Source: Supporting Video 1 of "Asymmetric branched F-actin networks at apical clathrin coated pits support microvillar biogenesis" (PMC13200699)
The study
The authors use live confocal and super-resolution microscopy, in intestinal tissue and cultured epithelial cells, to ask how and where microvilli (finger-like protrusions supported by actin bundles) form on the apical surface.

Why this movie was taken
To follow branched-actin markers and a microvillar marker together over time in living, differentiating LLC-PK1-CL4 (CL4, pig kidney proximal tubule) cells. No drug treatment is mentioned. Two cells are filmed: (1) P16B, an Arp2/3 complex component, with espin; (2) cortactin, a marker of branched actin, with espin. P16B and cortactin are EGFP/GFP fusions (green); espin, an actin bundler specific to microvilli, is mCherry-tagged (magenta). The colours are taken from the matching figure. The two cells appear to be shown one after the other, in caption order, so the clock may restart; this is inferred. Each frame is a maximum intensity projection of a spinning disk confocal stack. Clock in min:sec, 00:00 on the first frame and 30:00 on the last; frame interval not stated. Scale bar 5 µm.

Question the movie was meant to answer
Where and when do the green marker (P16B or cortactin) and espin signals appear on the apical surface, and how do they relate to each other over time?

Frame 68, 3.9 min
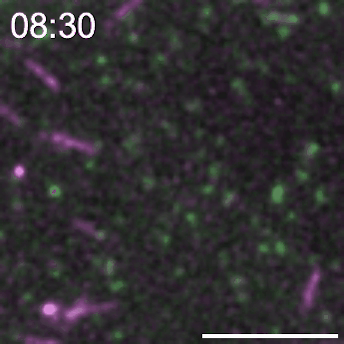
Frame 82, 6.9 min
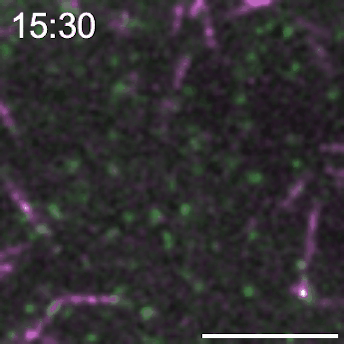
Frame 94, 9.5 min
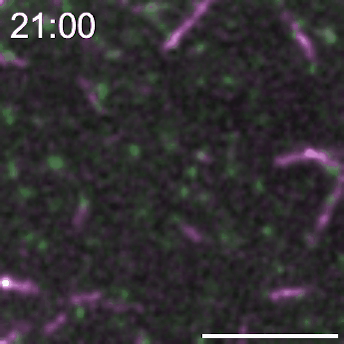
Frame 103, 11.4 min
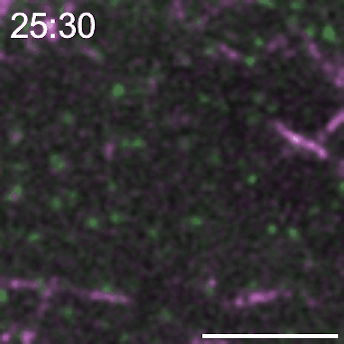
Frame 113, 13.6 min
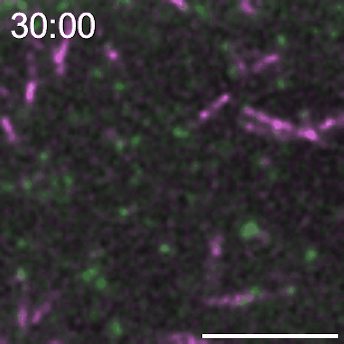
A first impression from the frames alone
A long-lived, nearly stationary Arp2/3 hotspot that keeps returning without building a lasting espin core. Seen: a pair or small cluster of P16B puncta occupies almost the same place at 03:30, 05:30, 08:30, 09:00, 11:00 and 13:00. A single punctum then sits about half a micrometre away in every sampled view from 18:30 to 25:30. One of the largest P16B spots of the record is nearby at 30:00. Espin is weak or absent, apart from a faint spot beside it around 15:00-15:30. The notes treat espin-free puncta as brief failures, but this place is marked for many minutes. Inference: the apical cortex may hold fixed Arp2/3 platforms, for example a persistent endocytic site, a membrane scaffold or a primed site lacking a bundler or tip factor. That it is one object between samples is inferred.

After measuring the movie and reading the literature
A branched-actin patch that lasts half an hour
In one filmed kidney cell, spots of the branched-actin machine Arp2/3 occupy one patch about a micrometre wide for nearly all of 30 minutes with only faint, brief flickers of the microvillus protein espin, but whether new spots keep returning or a few spots simply persist cannot be told.

The first reader saw Arp2/3 (P16B) returning to one place in the bare part of the cell without building a microvillus. The test that would show a re-used platform did not hold up, and apical depth and molecular identity cannot be tested from this movie. What is seen is persistence.

In one cell, P16B is present within 0.74 µm of the site centre in 56 of 61 time points at 4 SD. It is already there in the first frame. It appears as one spot, a pair or a small cluster until about 11:00, then mostly as one spot to 22:30, then weakly, and a large spot grows beside it at the end. Its 77% occupancy at 0.5 µm is the highest in the field; spots scattered at random never exceed 36%. Drift and repeated frames do not explain it.

Several measurements cut the claim down. The signal shifts by about 0.7 µm, so it is a patch, not a fixed point. Seven patches are occupied at least 57% of the time, so this one is the extreme of a group. Moving whole tracks to random places never reproduced the site when tracks were linked strictly (0 of 60), but did so in 6-14 of 60 trials when linking was looser, because a few long-lived wandering spots are then enough. Seven such patches still exceed the most seen in trials, five or six, though that threshold was chosen afterwards.

Espin is low but not uniquely so: it passes the threshold in 3 of 61 time points, and 8% of random boxes have as little. Faint espin dots sit beside the spot around 14:30-15:30 and 29:00-30:00, and none becomes a bundle before the movie ends.

The best reading, by inference, is a small number of long-lived, fluctuating Arp2/3 structures, probably endocytic. An endosome cluster or a basal plaque is not excluded, since a 5-8 µm stack was projected.

The source paper calls these networks transient and gives no dwell times or site re-use in its text, captions or supplement; its main figures could not be opened. The nearest paper I opened, PMC2731173, describes clathrin hot spots and long-lived plaques with Arp2/3, mainly on the adherent surface. What remains new is one long-occupied, espin-poor Arp2/3 patch in a cell making microvilli. The cortactin cell shows patches of weaker occupancy. Deciding it needs clathrin and endosome markers, depth, and sampling every few seconds.

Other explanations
1) Arp2/3-coated endosome or endosome cluster seen through the projection: for, wandering, splitting/merging, growth at 28-30 min, little espin, Arp2/3 known on endosomes (abstracts); against, nothing direct. About 25%.
2) Basal or subapical coated plaque, included because stacks are 5-8 µm and maximum-projected: for, such plaques carry Arp2/3 and cortactin; against, the paper describes apical views, but gives no limits for this stack. About 15%.
3) Unrelated, ordinary spots meeting by chance. For short-lived spots: excluded by random-position tests. For long-lived slowly moving spots with no shared platform: not excluded, 6-14 of 60 trials equal the site; against it, 7 dense patches versus at most 6 in trials. About 10% as unrelated spots of no special type; it also overlaps 1 and 2.
4) Centrosome or ciliary base (abstracts): for, a pair at 08:30-10:30; against, one to three spots, near loss of signal, several similar patches. Under 5%.
5) Hot pixel, repeated frames, drift: excluded.

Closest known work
PMC2731173 (passages opened), nearest: clathrin pits forming consecutively at one spot (hot spots) and long-lived plaques with Arp2/3 and cortactin. Same: long or repeated occupation of one place. Differs: clathrin marker, other cells, mainly adherent surface. What is left as new: long occupation of a patch by Arp2/3 in a cell making microvilli, viewed as apical.
PMC5511353 (passages opened): flat clathrin lattices as N-WASP/Arp2/3-controlled hubs; substrate-associated.
PMC13200699 (source, opened): P16B puncta become microvilli; networks called transient.
PMC3380866 and PMC9274145 (abstracts): Arp2/3 on endosomes. PMC4802043 (abstract): centrosome.
The same group's 2025 paper on pits and microvilli was not found in the searchable set and could describe this.

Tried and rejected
Random positions and time-shuffled frames as an explanation: rejected. Hot pixel, drift, repeated frames: rejected. Re-use of a fixed platform: supported by strict-link track relocation (0 of 60), not by loose linking (14, 6, 11 of 60) nor at 0.3 µm. Uniqueness: rejected, 7 patches. Exceptional lack of espin: not supported, 8% of random boxes are as low. Periodic bursts: not supported, intensity autocorrelation 0.38 at 30 s, no clean period. Not possible here: clathrin, endosome marker, depth, faster sampling.

